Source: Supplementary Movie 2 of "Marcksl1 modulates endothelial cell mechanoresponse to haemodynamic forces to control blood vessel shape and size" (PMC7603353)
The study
The authors raise or remove Marcksl1, an actin-bundling protein found at the endothelial cell membrane, in living zebrafish embryos, and ask what it does to endothelial cells and blood vessels.

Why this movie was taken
It compares a control vessel with one containing cells given extra Marcksl1b. Both panels show an intersegmental vessel (ISV, a small trunk vessel) in a 2 days post-fertilization embryo. Left, "Control": Tg(kdr-l:ras-mCherry), a membrane-tagged mCherry in endothelial cells. Right, "Marcksl1b OE": mosaic overexpression of Marcksl1b-EGFP, meaning only some endothelial cells carry it; the tagged protein sits at the plasma membrane. Signal appears dark on a light background. The channel shown on the right is not stated; it is probably Marcksl1b-EGFP. Embryos are anaesthetised and imaged by spinning disc confocal. The clock is hours:minutes, 00:00 to 02:59, about 1 min per frame. Scale bars 10 µm.

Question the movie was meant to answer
Over about three hours, do the vessel's shape and width and the endothelial membrane behave differently with extra Marcksl1b than in the control, and if so how?

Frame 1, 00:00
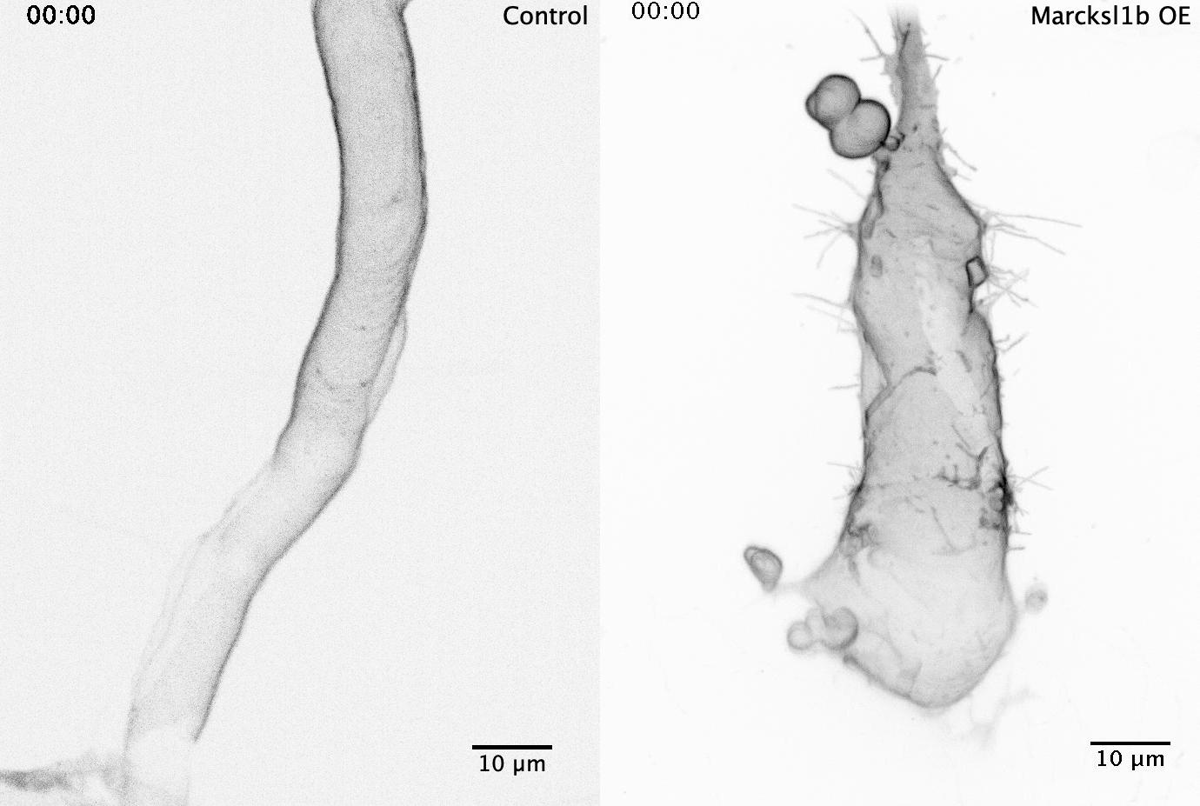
An intersegmental vessel is a tube of a few thin endothelial cells, joined edge to edge around a lumen that carries blood between the main trunk vessels. Blood pressure pushes outward on the wall, and each cell resists with its junctions and with the actin cortex beneath its membrane. By 2 days these vessels are normally lumenised, and their cells have largely lost the filopodia of sprouting. Marcksl1b bundles actin at the membrane, so extra protein could change both the protrusions a cell makes and how far its wall yields to pressure.

The control cells, outlined by ras-mCherry, form a smooth, gently curved tube about 9–11 µm across, with almost no protrusions. The vessel with Marcksl1b-overexpressing cells is already abnormal: it widens from a neck of roughly 4 µm to about 17 µm, and to over 20 µm near its base. Its cells extend many thin filopodia, some about 10 µm long, and carry rounded membrane swellings, including a pair near the neck that resemble large blebs. Paler wall patches probably mark cells with little or no Marcksl1b-EGFP, as mosaic expression predicts. The narrow neck may likewise reflect which cells express it. Because overexpression began before filming, this frame cannot show how the widening arose.

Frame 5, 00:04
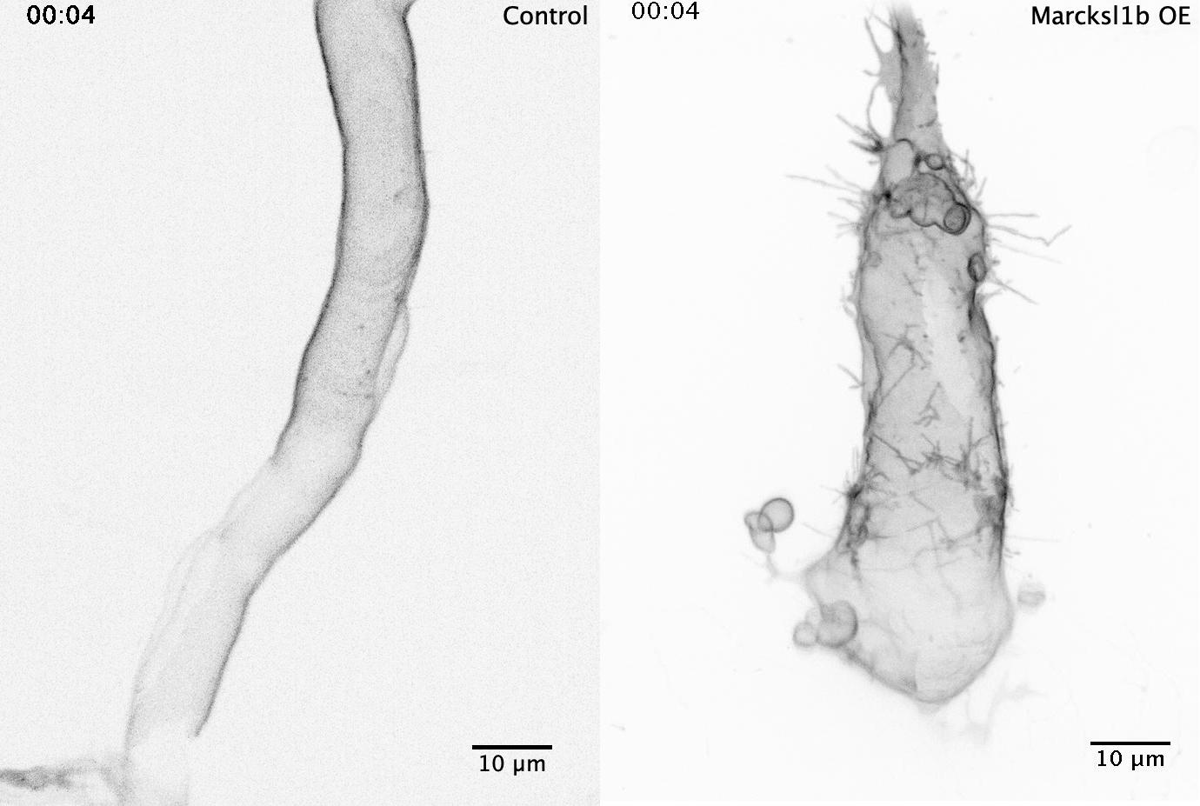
The cells with extra Marcksl1b are remodelling their membrane within minutes, while the vessel keeps its overall width. The large paired swelling beside the neck, with lobes about 7–8 µm across, held its shape for the first minute, standing clear of the wall on its outer, tissue-facing side. It then shifted onto the shoulder of the vessel, rounded into one sphere by 00:03, and by 00:04 had crumpled into small lobes. Such speed supports the bleb reading: pressure inflates membrane that has lost its hold on the cortex, and actomyosin reassembling beneath probably pulls it back in. In a companion recording from the same study, swellings like these on vessels with extra Marcksl1 hold the dye injected into the blood, so lumen fluid pushing out a thin patch of the whole cell probably fills them here too, though no lumen label is shown. The stalked swelling near the base, by contrast, rounded up and enlarged.

Filopodia also multiplied across the middle of the wall, with a dense tuft beside the neck, consistent with Marcksl1b favouring bundled actin. The control cells made neither blebs nor filopodia, and their tube kept its shape.

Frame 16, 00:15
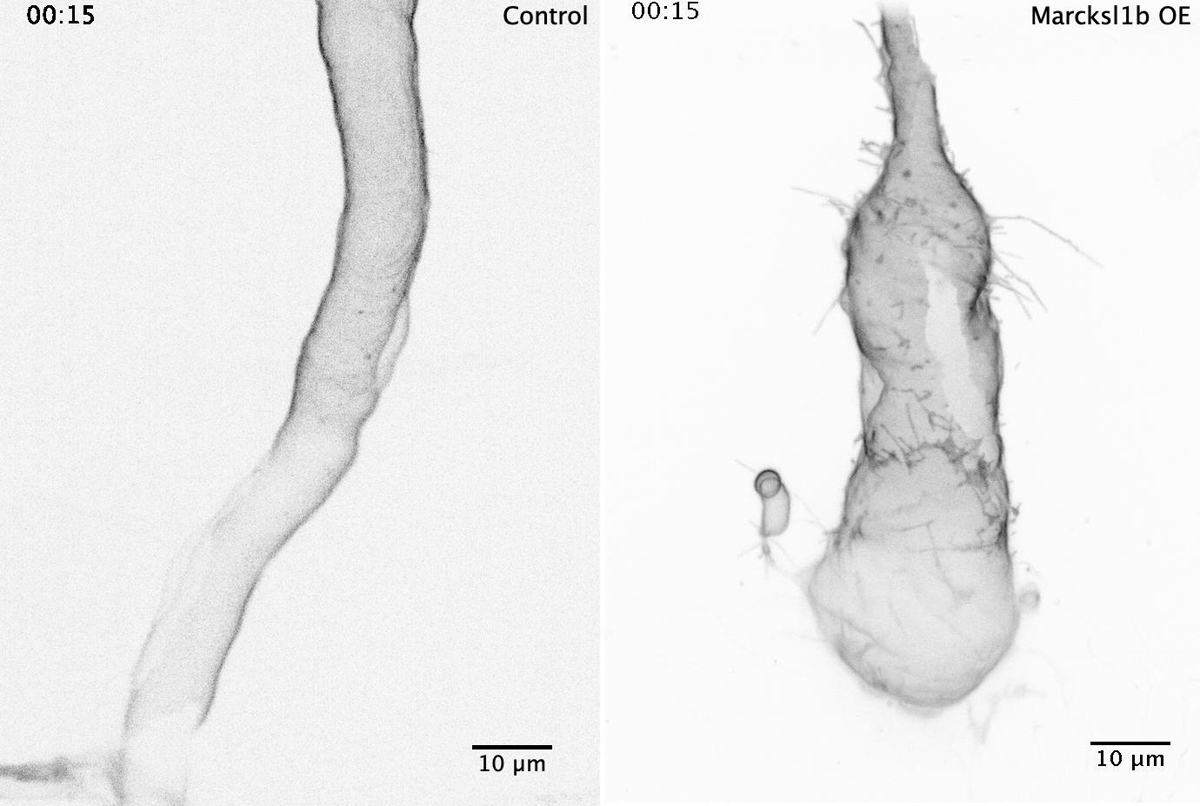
The wall carrying extra Marcksl1b takes its blebs back first, and then swells and smooths in a single abrupt step. The crumpled bleb beside the neck flattened into a transverse fold by 00:08, then shrank to a short streak, and the pair at the base dwindled, all while the wall was holding or slightly narrowing; bleb retraction therefore did not need swelling. Between 00:14 and 00:15 the middle and shoulder widened by about 2 µm, roughly a tenth, and the angular base became a rounded dome, while the neck stayed narrow. The likeliest reading is a lumen filling against a compliant wall, so that slack membrane is pulled taut. Local relaxation of cortical tension could look the same, and pressure was not measured.

Many short filopodia and a dark fold on one flank disappeared in that same minute, but long shoulder filopodia and a band across the middle persisted, perhaps along a cell border. The sharper pale patch supports a poorly expressing cell. The stalked swelling kept folding and re-rounding, suggesting its own active cortex. The control tube was unchanged.

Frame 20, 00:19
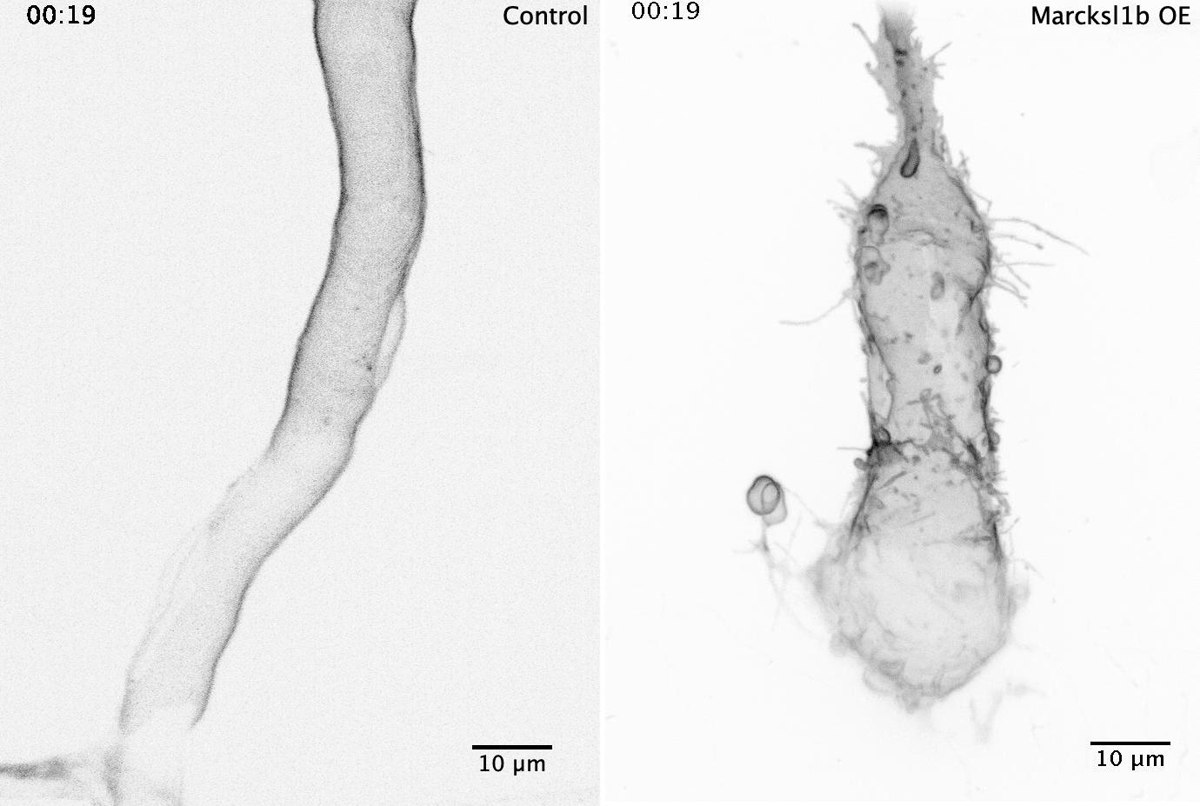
The vessel wall carrying extra Marcksl1b has reversed its swelling at once: it narrows while its cells bleb again. The middle lost its gain within about two minutes, from roughly 18 to 16 µm by 00:17, and the domed base drew in too, leaving a ragged fringe of membrane around it. The first new bleb, about 4 µm across, appeared on the shoulder at 00:16. More followed on the shoulder and along the flank, and by 00:19 small ones dotted the middle and a droplet-shaped one sat at the neck.

Two explanations fit. A lumen losing pressure would leave slack membrane that buckles into blebs and folds; alternatively, actomyosin contraction could narrow the wall and squeeze fluid into weakly anchored membrane. Either way, blebbing here accompanies narrowing, as smoothing accompanied swelling.

Short filopodia returned along the neck and flanks. The pale patch shrank and blurred, so its earlier sharpness probably partly reflected stretching rather than a fixed cell outline. The control tube stayed smooth and kept its width.

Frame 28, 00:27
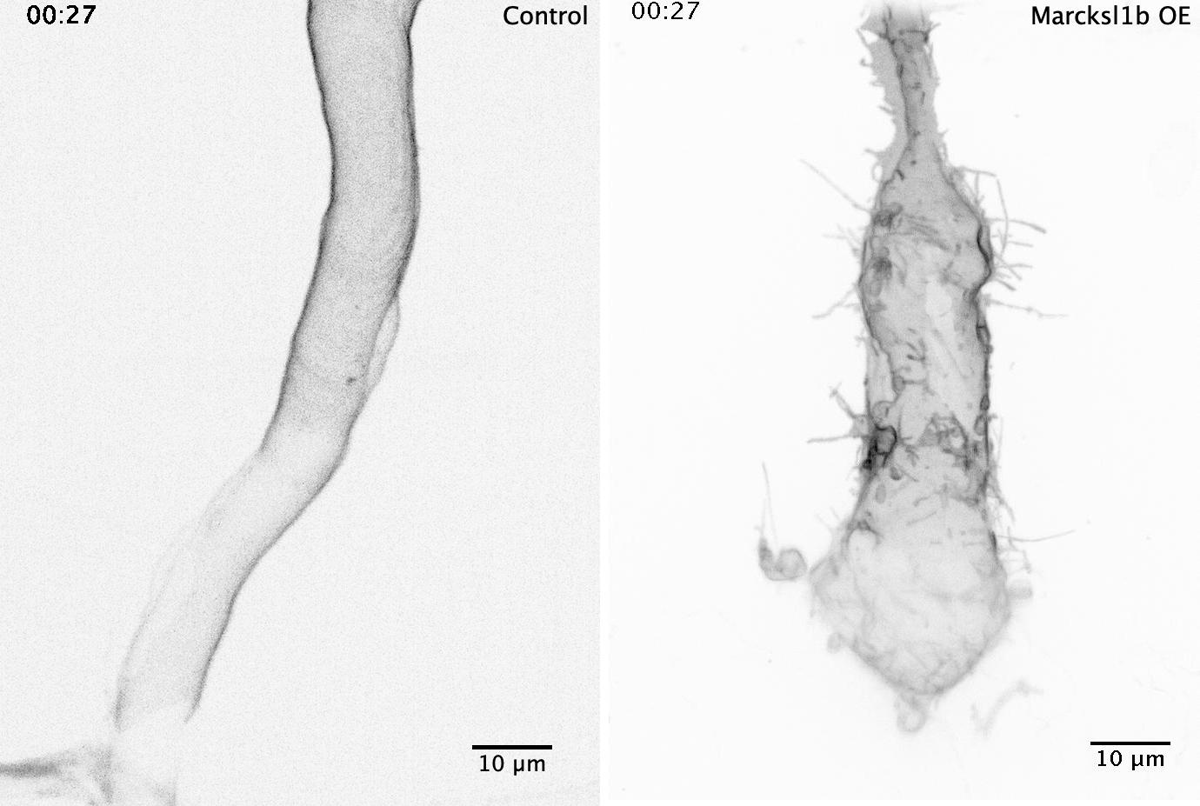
The endothelial cells with extra Marcksl1b keep cycling their blebs while the vessel's middle holds at about 15 µm. Bleb turnover therefore does not need continuing changes in vessel width, so the link to narrowing I suggested earlier is looser than it seemed. The neck droplet crumpled by 00:22 and dwindled to a streak. On the shoulder, blebs clustered, one rounded to about 4 µm at 00:26, then collapsed into dense creases by 00:27. Local cortical detachment and repair would explain this patch-by-patch cycling.

Filopodia lengthened in places, with new ones near 10 µm on the shoulder and beside the base. Others fan out from the dense membrane clump at one end of the mid-wall band, consistent with bundled actin there. The stalked swelling split into two lobes, crumpled, drew toward the base and by 00:27 bore a thin filopodium. That favours a living cell extension over a shed fragment.

The base became angular again; the control tube stayed smooth.

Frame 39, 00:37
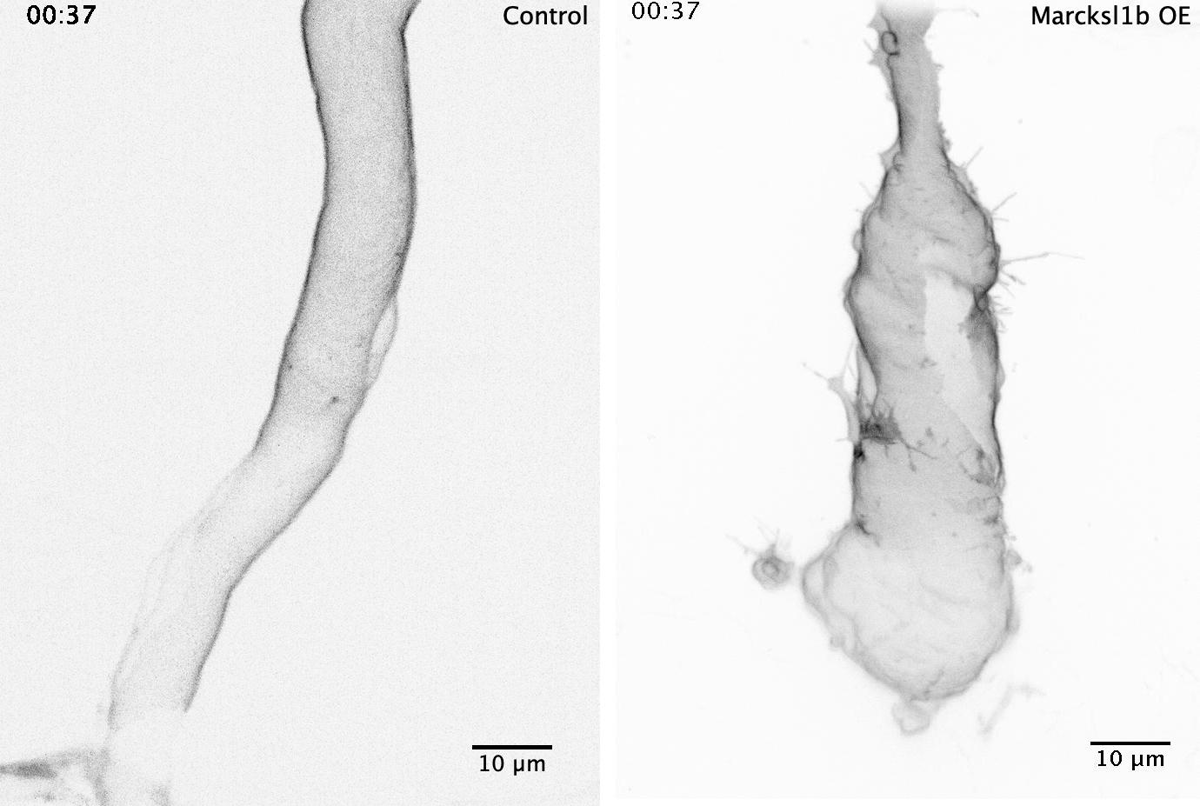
The vessel wall carrying extra Marcksl1b has gone through a second swell-and-smooth episode, as abrupt as the first. Until 00:35 its middle stayed near 15–16 µm, creased and blebbing; most of the widening came in the next minute, and by 00:37 it reached about 18 µm, the base was a rounded dome, and most blebs and short surface filopodia had gone. The neck's inner channel also widened, to roughly 5–6 µm. Near-simultaneous expansion along the whole segment favours a surge of fluid or pressure into the lumen over local cortical relaxation, though flow is not visible. Swelling thus seems to pull slack membrane taut, even if blebbing can continue at steady width.

The pale patch regained sharp, angular edges in the same region, so it probably is a low-expressing cell area that stretching reveals, contrary to my doubt at 00:19.

Beside the dense mid-wall clump, cells extended a branched, web-like protrusion from 00:31, which shrank but survived the swelling. The stalked swelling sprouted several filopodia. The control tube stayed smooth but has begun to widen gently, from about 9.5 to 10.4 µm since 00:19, without blebs or folds.

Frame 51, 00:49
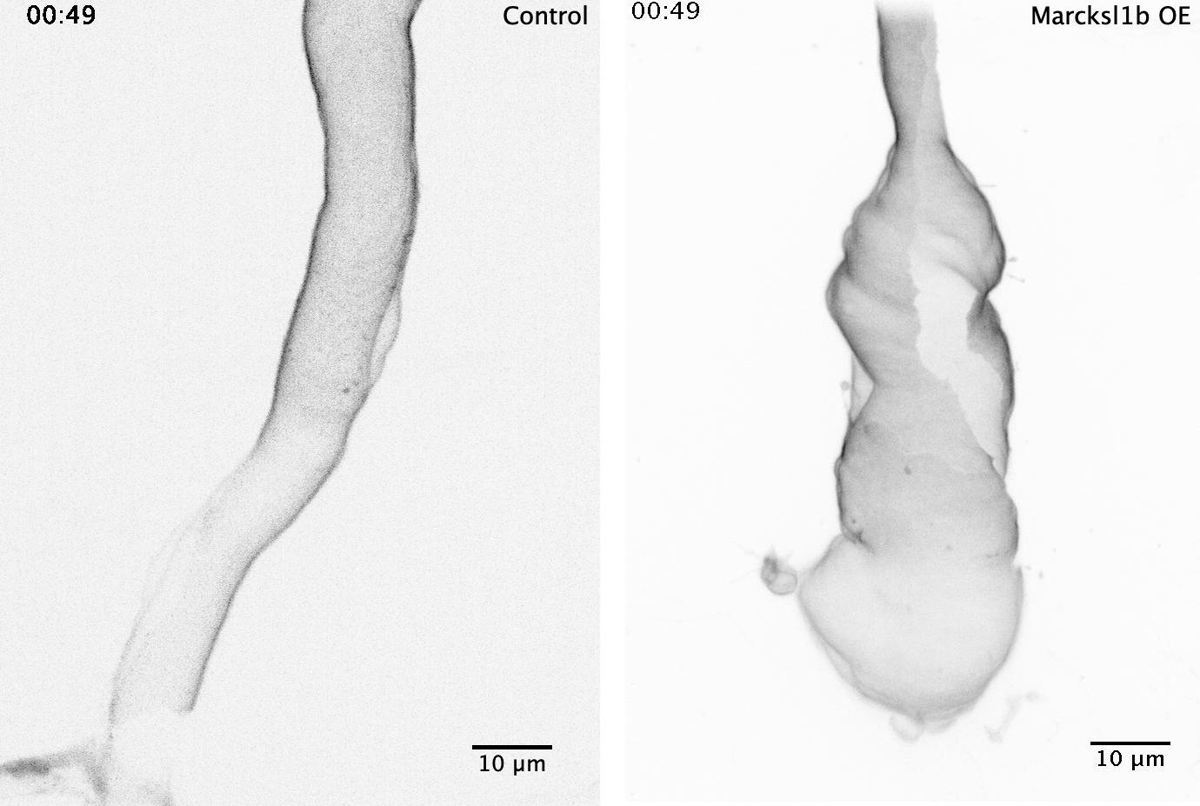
The wall carrying extra Marcksl1b has swollen further and stayed swollen, now with almost no surface protrusions. Filling paused until about 00:41, with long filopodia still on the shoulder, neck and stalked swelling. From 00:43 the wall stretched smooth, and by 00:49 its bulges reached about 21–23 µm and its base about 28 µm. Deep oblique grooves and a waist near 18 µm remained between them, so the wall yields unevenly, perhaps because cell borders, stiffer cortex or surrounding tissue restrain it.

Filopodia and the dense mid-wall clump dwindled over several minutes. Membrane tension opposing protrusion could explain this, but the stalked swelling's filopodia also shortened, so a cell-wide drop in actin assembly is possible.

The pale patch gained a crisp, scalloped edge continuing toward the neck as a seam, probably a border between cells expressing different amounts. A faint step where the mid-wall band lay supports a border there too. The control tube widened only slightly, to about 10.6 µm, and stayed smooth.

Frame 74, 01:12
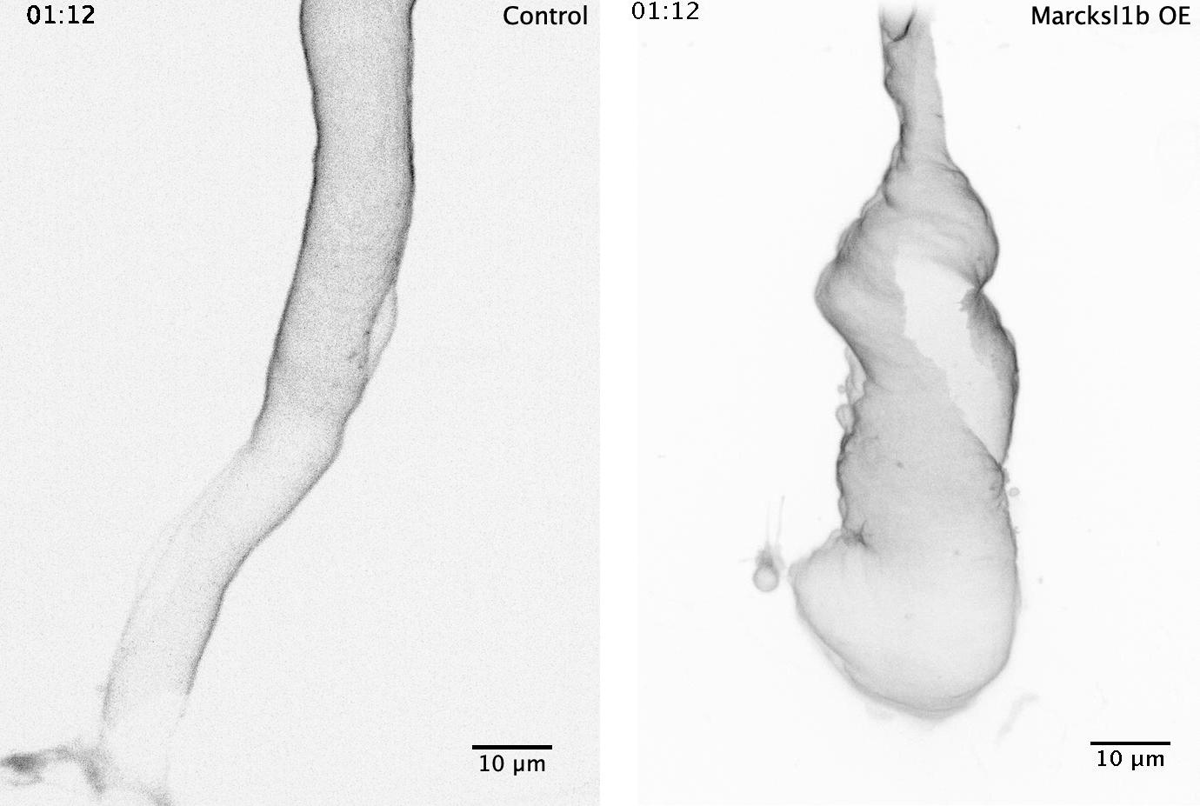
The wall carrying extra Marcksl1b loosens briefly, then refills to its widest yet, so its swelling is still reversible. Narrowing began at 00:51, with small blebs in the same minute; by 00:53 the largest on the flank beside the pale patch was about 5–7 µm across, and by 00:55 the shoulder had narrowed by roughly a tenth. The wall re-expanded from 00:57, the blebs went within about four minutes, and by 01:05 it was broad and smooth, its base about 30 µm across. It then eased by a few percent, and by 01:12 creases and small blebs had returned on the neck, shoulder and one flank, while the base stayed a taut dome about 29 µm across.

Between 00:51 and 00:53 a streak in the mid-wall became a branched protrusion; a streak then ran along the faint step to the patch's tip, leaving a dense clump there. This suggests that Marcksl1b-rich protrusions arise at the cell border. The stalked swelling regrew long filopodia and kept them while the wall smoothed, favouring local wall tension over the cell-wide actin drop I raised. The control tube stayed smooth and reached about 11.3 µm.

